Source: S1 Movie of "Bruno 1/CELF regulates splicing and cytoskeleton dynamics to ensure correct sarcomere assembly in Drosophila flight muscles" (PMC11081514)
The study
The authors study Bruno 1 (Bru1), a CELF-family RNA-binding protein, in the developing indirect flight muscles of Drosophila. They compare control animals with bru1M3, a CRISPR-made truncation allele of bru1, looking at muscle structure, RNA splicing and contractility.

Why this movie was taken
It is part of the live imaging of dorsal-longitudinal flight muscle fibres (DLMs) in pupae at 48 h after puparium formation. Talin-YPet, an endogenously tagged protein shown in grey, localizes strongly to the tendon attachment sites at the muscle tips. Four recordings are placed side by side: three controls, labelled "Talin-YPet (single)", "(double)" and "(triple)", and at far right "bru1M3, Talin-YPet". Confocal imaging with a 40x water objective; the methods give 0.65 s per frame, and this file is a short clip of 15 frames. Timer at bottom left, 00:00 to 00:08, apparently min:s. Scale bar 50 µm.

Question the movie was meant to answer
Do the developing flight muscle fibres move on their own at this stage, and if so, how does any movement compare between control and bru1M3 animals?

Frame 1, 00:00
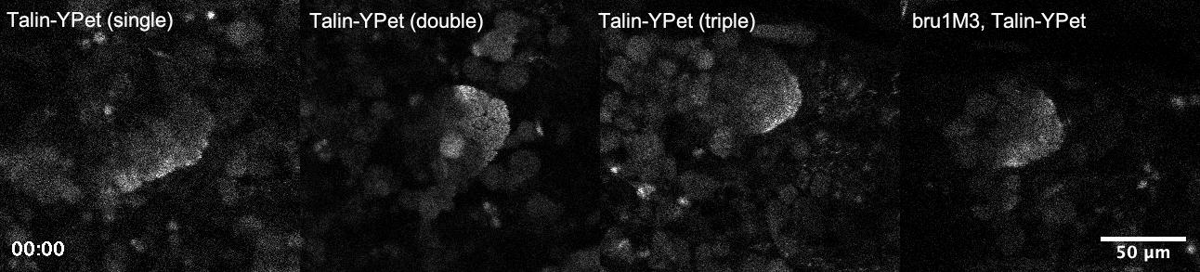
Each recording shows the end of one dorsal-longitudinal flight muscle fibre, a large multinucleate cell anchored to tendon cells of the thoracic epidermis. At the fibre tip, talin links integrins in the membrane to actin, so force from the myofibrils passes into the tendon. Talin-YPet therefore marks the point where any pull should show. It is concentrated along the rounded tip in all three controls and in bru1M3, so the mutant fibre has also built a talin-rich attachment, although a single still cannot show how well it bears load. The dim round bodies around the fibres are probably fat body cells or hemocytes.

From other work, at 48 h the myofibrils already contain immature sarcomeres, and developing flight muscle can twitch spontaneously, well before stretch-activated flight. Bru1 directs flight-muscle splicing of many sarcomere transcripts, so its loss could alter how force is made or controlled. The experiment asks whether the fibres move without stimulation, and whether bru1M3 changes that movement. "Single", "double" and "triple" probably name the number of twitches per event.

At 00:00 the tips have smooth, intact outlines. This is the reference position; one frame cannot tell a resting fibre from one in mid-twitch.

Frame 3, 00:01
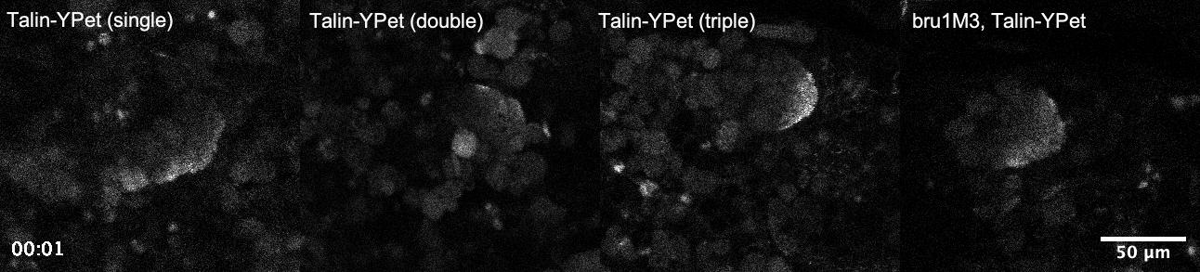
All three control fibres twitch, while the bru1M3 fibre stays put. The control tips hold still for the first two frames, so the opening view probably is rest, then each shifts within one frame interval (about 0.65 s): by about 6 µm in "single" and 7–10 µm in "double" and "triple". Such a fast shift fits actomyosin contraction rather than growth or migration, probably triggered by a calcium rise, as accompanies every spontaneous twitch recorded in developing abdominal muscle (PMC5399620). Cells touching the fibre are carried along while more distant ones barely move, which argues against drift of the whole animal.

The tips move outward relative to the visible section of the fibre. In "double" and "triple" that section is a rounded profile bordered by other cells, so the belly probably runs out of the focal plane and the direction of shortening cannot be read. The fibre may be shortening, sliding or tilting, or be pulled by neighbouring muscle. Talin-YPet dims in "double" and sharpens in "triple", most likely because the tips move through the focal plane; talin turnover is too slow.

The bru1M3 tip holds its position, but one interval cannot separate failure to contract from a pause between twitches. The common onset probably reflects how the clips were aligned.

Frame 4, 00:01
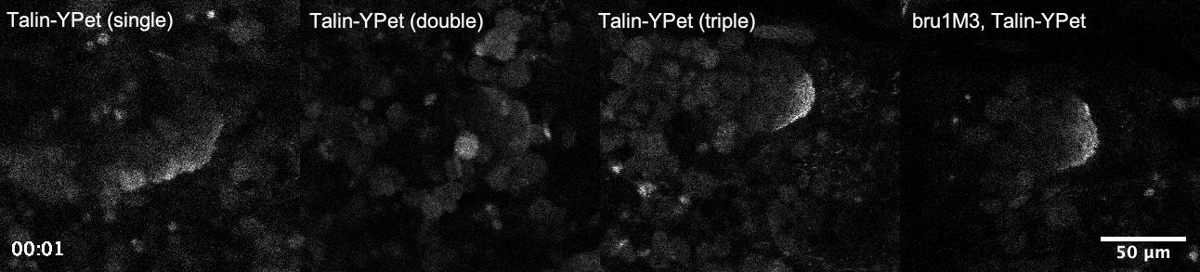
The bru1M3 fibre now moves, so its stillness in the last interval was a pause, not an inability to move. Within about 0.65 s its tip is displaced outward by roughly 21–24 µm, more than twice the shift of the "double" and "triple" tips and about four times that of "single". Cells beside the fibre follow by about half as much, a cell just ahead of the tip moves some 6 µm, and more distant ones barely move, so whole-animal drift is unlikely. This speed fits actomyosin contraction, though a tug from an unseen neighbouring muscle remains possible. The large excursion could mean stronger or less restrained contraction, as might follow if sarcomere proteins are mis-spliced without Bru1, but one event cannot establish that. The talin-rich cap stays continuous and looks sharper, with no visible detachment; the sharpening and slight reshaping probably reflect a new optical section.

The "single" and "triple" control tips have slipped back by only about 1 µm. In "double" the movement is still under way: the round cell against the fibre is carried nearly 2 µm further, and Talin-YPet at the tip fades more, most likely because the tip is leaving focus.

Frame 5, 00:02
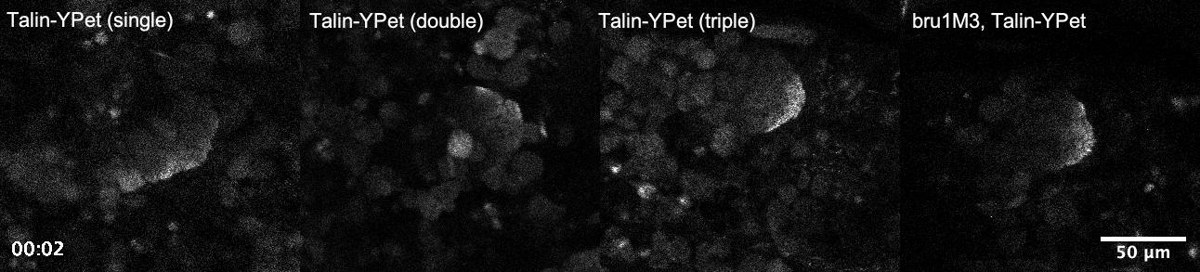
The control fibres are now relaxing, while the bru1M3 fibre is still near the peak of its excursion. In "triple" the talin-rich tip moves back toward the fibre body by about 6–7 µm, most of its earlier shift. A cell beside the fibre shifts a little as well, while distant cells stay put, so this is local recoil. "Single" slips back by 2–3 µm, about half of its smaller shift. In "double" the round cell against the fibre returns by about 4 µm with the tip, and Talin-YPet reappears along the tip as it returns to focus, which supports reading its fading as motion, not talin loss.

In "triple", displacement took one frame interval and most of the return begins one interval later. That fits a brief twitch: calcium is probably pumped back into the sarcoplasmic reticulum, cross-bridges detach, and elastic tension in the fibre and tendon pulls the tip back.

The bru1M3 tip retreats by only 2–3 µm, about a tenth of its excursion. Since it moved one interval later than controls, this does not yet show slower relaxation. Its talin cap remains continuous.

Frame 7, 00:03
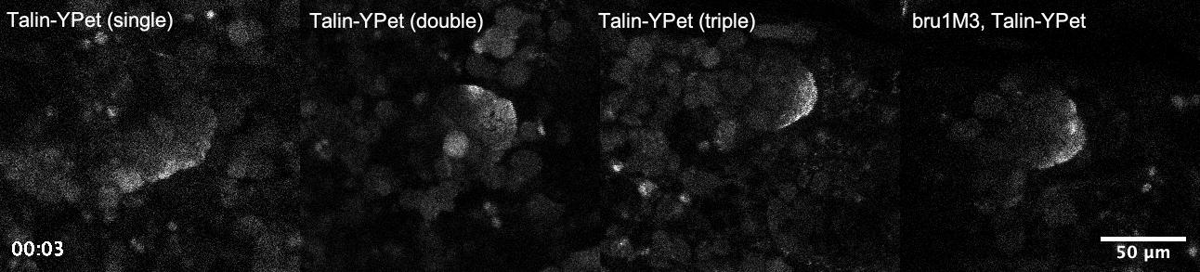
The "triple" control fibre twitches a second time, while the other three fibres are still relaxing. Its tip rests for one frame interval, then jumps outward by about 9 µm within the next, reaching the same point as in its first twitch. A neighbouring cell is dragged only about 3 µm and more distant cells stay put, so the motion is local again. This supports reading the labels as twitches per event. The fibre or its drive was ready again about 2.6 s after the first twitch, probably through another calcium release.

The bru1M3 tip retreats by roughly 6 µm more, slowing toward the end, and remains 12–15 µm outside its resting position. This gradual return fits passive recoil as cross-bridges detach. About 2 s after its peak it has recovered only about 40% of its excursion, whereas "single" and "double" have recovered about 60–70% at similar delays. That hints at slower recovery in the mutant fibre, but its excursion was also larger and it is one fibre. In "double", the tip settles about 4 µm inward, and its talin-rich edge becomes clearer, probably as it returns to focus. All four attachments remain continuous under load.

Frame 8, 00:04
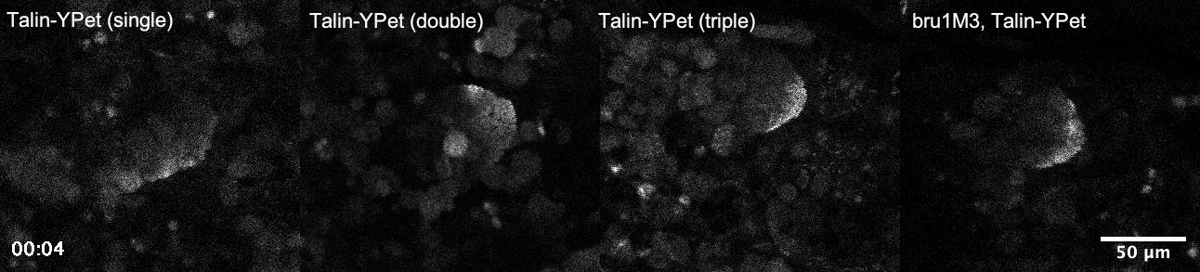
The "triple" control fibre is relaxing from its second twitch, while the other three fibres stay almost still. Its talin-rich tip recoils toward the fibre body by about 7 µm, most of the 9 µm it had just moved outward. Cells beside the fibre follow by only about 3 µm and those beyond the tip barely shift, so the recoil is again local. As after the first twitch, calcium is probably being cleared and cross-bridges are detaching. The first displacement was held for about one interval and this one was not; the second twitch may be briefer, but sampling is too coarse to be sure.

The bru1M3 tip moves back by only about 1 µm and is still some 12–14 µm beyond its starting position. The fibre may retain tension, be recoiling slowly against its surroundings, or have settled at a new position after slipping past them. "Single" is now within about 2 µm of its start and "double" within 5 µm, so some residual displacement is not specific to the mutant, but it is largest there. Talin-YPet still caps every tip, with no sign of detachment.

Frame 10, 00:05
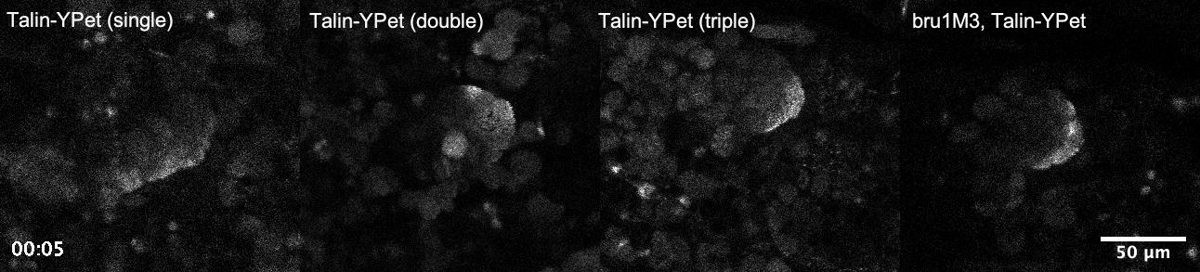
All four fibres are quiet over this interval of about 1.3 s, and none twitches again. The "triple" control tip creeps only another 1–2 µm toward the fibre body, with most of that in the first frame. Its second twitch has therefore ended as a fast recoil with a small, slow tail. This fits cross-bridges detaching first, then the fibre and its attachment settling viscoelastically. "Single" and "double" slip back by less than 1 µm, with no clear second twitch in "double" so far.

The bru1M3 tip slips back by less than 1 µm, still well outside its starting point. So short and slow a change cannot tell a fibre that has settled in a new position from one that is recoiling very slowly or holding low tension. The "triple" fibre shows that twitches are separated by rest; the mutant fibre has made one movement and is now without a new one. Talin-YPet still caps every tip.

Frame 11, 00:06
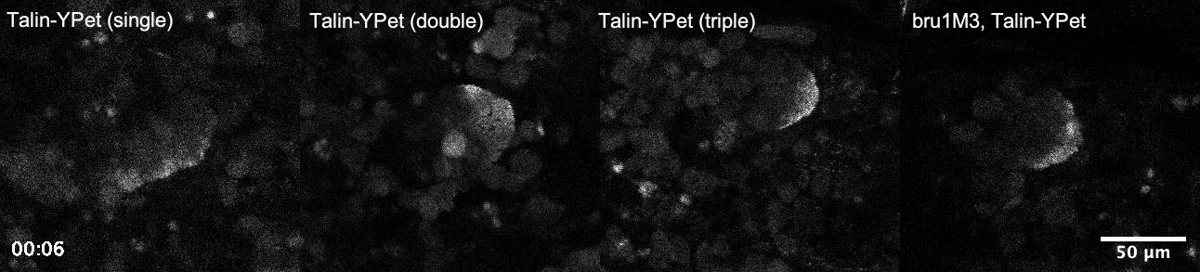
The "triple" control fibre fires its third twitch while the other three stay quiet. Its talin-rich tip jumps outward by about 9 µm, nearly the same size and direction as its first two excursions. An adjacent cell follows by only about 3 µm and more distant cells barely move, so the displacement is again local. The count now matches the "triple" label. The spacing is also similar, roughly 2.6 s give or take a frame, which suggests a regular drive, probably repeated calcium release set by an intrinsic or neural rhythm, although three events are few for judging rhythm. The matched amplitudes show no fatigue over this bout and suggest that the fibre and its attachment recover elastically between twitches.

The bru1M3 tip holds its displaced position to within about 1 µm, with a slightly altered talin outline but no new excursion. "Single" and "double" also hold, so "double" still shows no clear second twitch.

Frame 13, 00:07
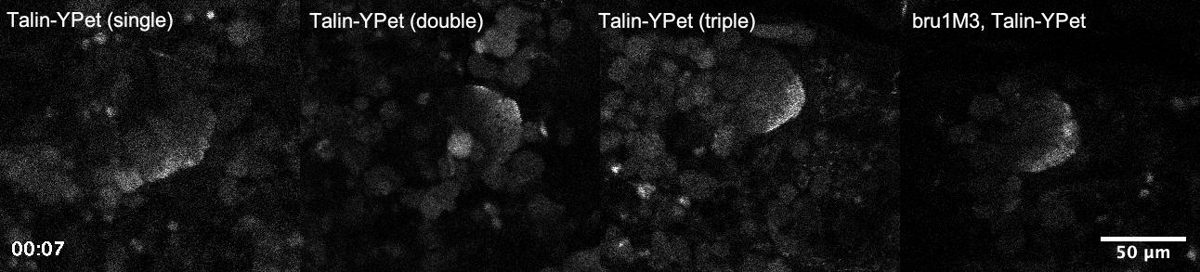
The "triple" control fibre is relaxing from its third twitch, while the "double" control fibre starts its second. In "triple", the talin-rich tip recoils about 7 µm toward the fibre body within one frame interval, then by only about 1 µm more. This repeats the fast recoil and small tail seen after the second twitch, as expected if cross-bridges detach quickly and the stretched attachment then settles.

The "double" tip holds still at first, then moves outward by about 5 µm, well short of its first excursion. The round cell against the fibre is carried some 3–4 µm with it, so more than a focus change is involved, although Talin-YPet along the cap also dims. This second movement comes roughly 6.5 s after the first, against about 2.6 s in "triple", so twitch spacing varies between control fibres.

"Single" stays quiet. The bru1M3 tip creeps back by about 2 µm toward the fibre body, with a slight change in outline. This is the direction of recoil, so it is not a new twitch but a slow continuation of the return.

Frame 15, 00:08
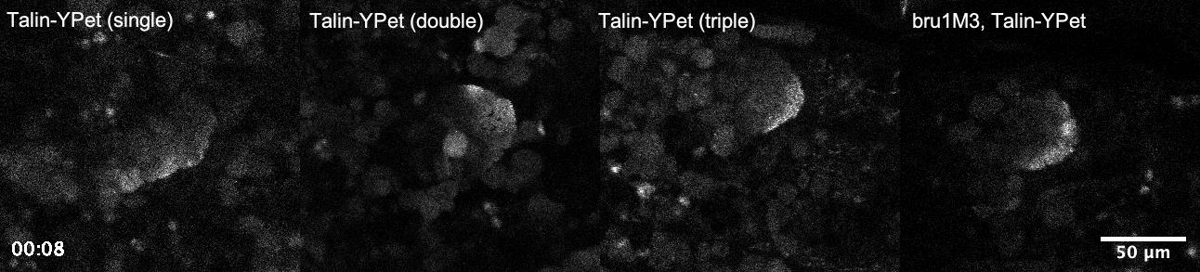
The "double" control fibre relaxes from its second movement, and no fibre starts a new twitch. Its talin-rich tip recoils by about 3 µm within one frame interval and then by only about 1 µm more, the same fast recoil and small tail seen in "triple". The round cell against the fibre returns by about 2.5–3 µm and more distant cells move 1 µm or less, which supports calling this a real second twitch. Talin-YPet brightens again, and the small dark gaps seen in the cap at rest become clear once more, probably because the section again grazes the attachment face, where talin may cluster at myofibril ends. The bru1M3 tip creeps back by another 1 µm or so.

Over the clip, the controls twitched once, twice and three times, and bru1M3 once, with the largest excursion and a slow, incomplete return: it ends about 9–10 µm beyond its start, the controls 1–4 µm. Bru1 is therefore not required for this fibre to move at 48 h, if the pull is its own. One mutant fibre in an 8 s excerpt cannot establish a difference in twitch frequency or strength. Talin-YPet still caps every tip, with no visible detachment.

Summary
Flight muscle fibres pull on tendon cells through talin-rich attachments, so displacement of the Talin-YPet cap reports mechanical activity at the tip. After a brief rest, all three control fibres moved by 00:01, their tips shifting about 6 µm ("single") to 10 µm within one frame interval, with "double" going slightly further in the next. The bru1M3 fibre followed one interval later with about 21–24 µm. From 00:02 the tips recoiled, probably as calcium was cleared, cross-bridges detached and elastic tension pulled them back. The "triple" fibre twitched again at about 00:03 and 00:06, each time by about 9 µm, and returned nearly to its starting position. "Double" made a smaller second movement of about 5 µm at about 00:07, and "single" did not repeat. The bru1M3 tip recoiled slowly and without a clear stop, from about 12–14 µm beyond its start at 00:04 to about 9–10 µm at 00:08. All caps stayed attached. Calcium and cross-bridges were not imaged.

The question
The movie partly answers it. It clearly shows fast, intermittent movement without any stimulus mentioned: compare 00:00 with 00:01 for both genotypes, and 00:04, 00:06 and 00:08 for repeated twitching in "triple". This agrees with earlier recordings, in which wild-type flight muscle twitches most at 48 h, in single and double twitches (PMC6005683). Local motion argues against whole-animal drift, but a tug from neighbouring muscle is not excluded. The bru1M3 fibre moves too, so Bru1 is not required for movement, provided the pull is the fibre's own. It moved once, about two to four times as far as the controls and with slower, incomplete return. One mutant fibre, controls apparently chosen to illustrate twitch number, and about 8 s cannot establish a difference in frequency or strength.

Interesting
First, the "triple" fibre twitched at similar size, about 2.6 s apart, while "double" waited about 6.5 s. This could reflect a rhythmic drive, either neural or intrinsic. Confidence is low with three events; longer GCaMP recordings with motor neurons silenced would test it.

Second, about 2 s after its peak the bru1M3 tip had recovered only about 40% of its excursion, against roughly 60–70% in "single" and "double" at similar delays, while "triple" recovered most of each twitch within one or two intervals. Mis-spliced sarcomere proteins could slow relaxation or alter stiffness, or the larger excursion alone could explain it. Confidence is low; faster imaging of many fibres, matched for excursion, with calcium reporting and laser severing would help.

Third, the tips moved outward relative to the visible section of the fibre. Where the section is clear it is a rounded profile bordered by other cells, so the belly probably lies out of focus and this direction may still be shortening toward it; sliding, tilting or a pull from neighbours are alternatives. I am fairly sure of the direction but not the cause; imaging both fibre ends and adjacent muscles in fast volumes would decide.

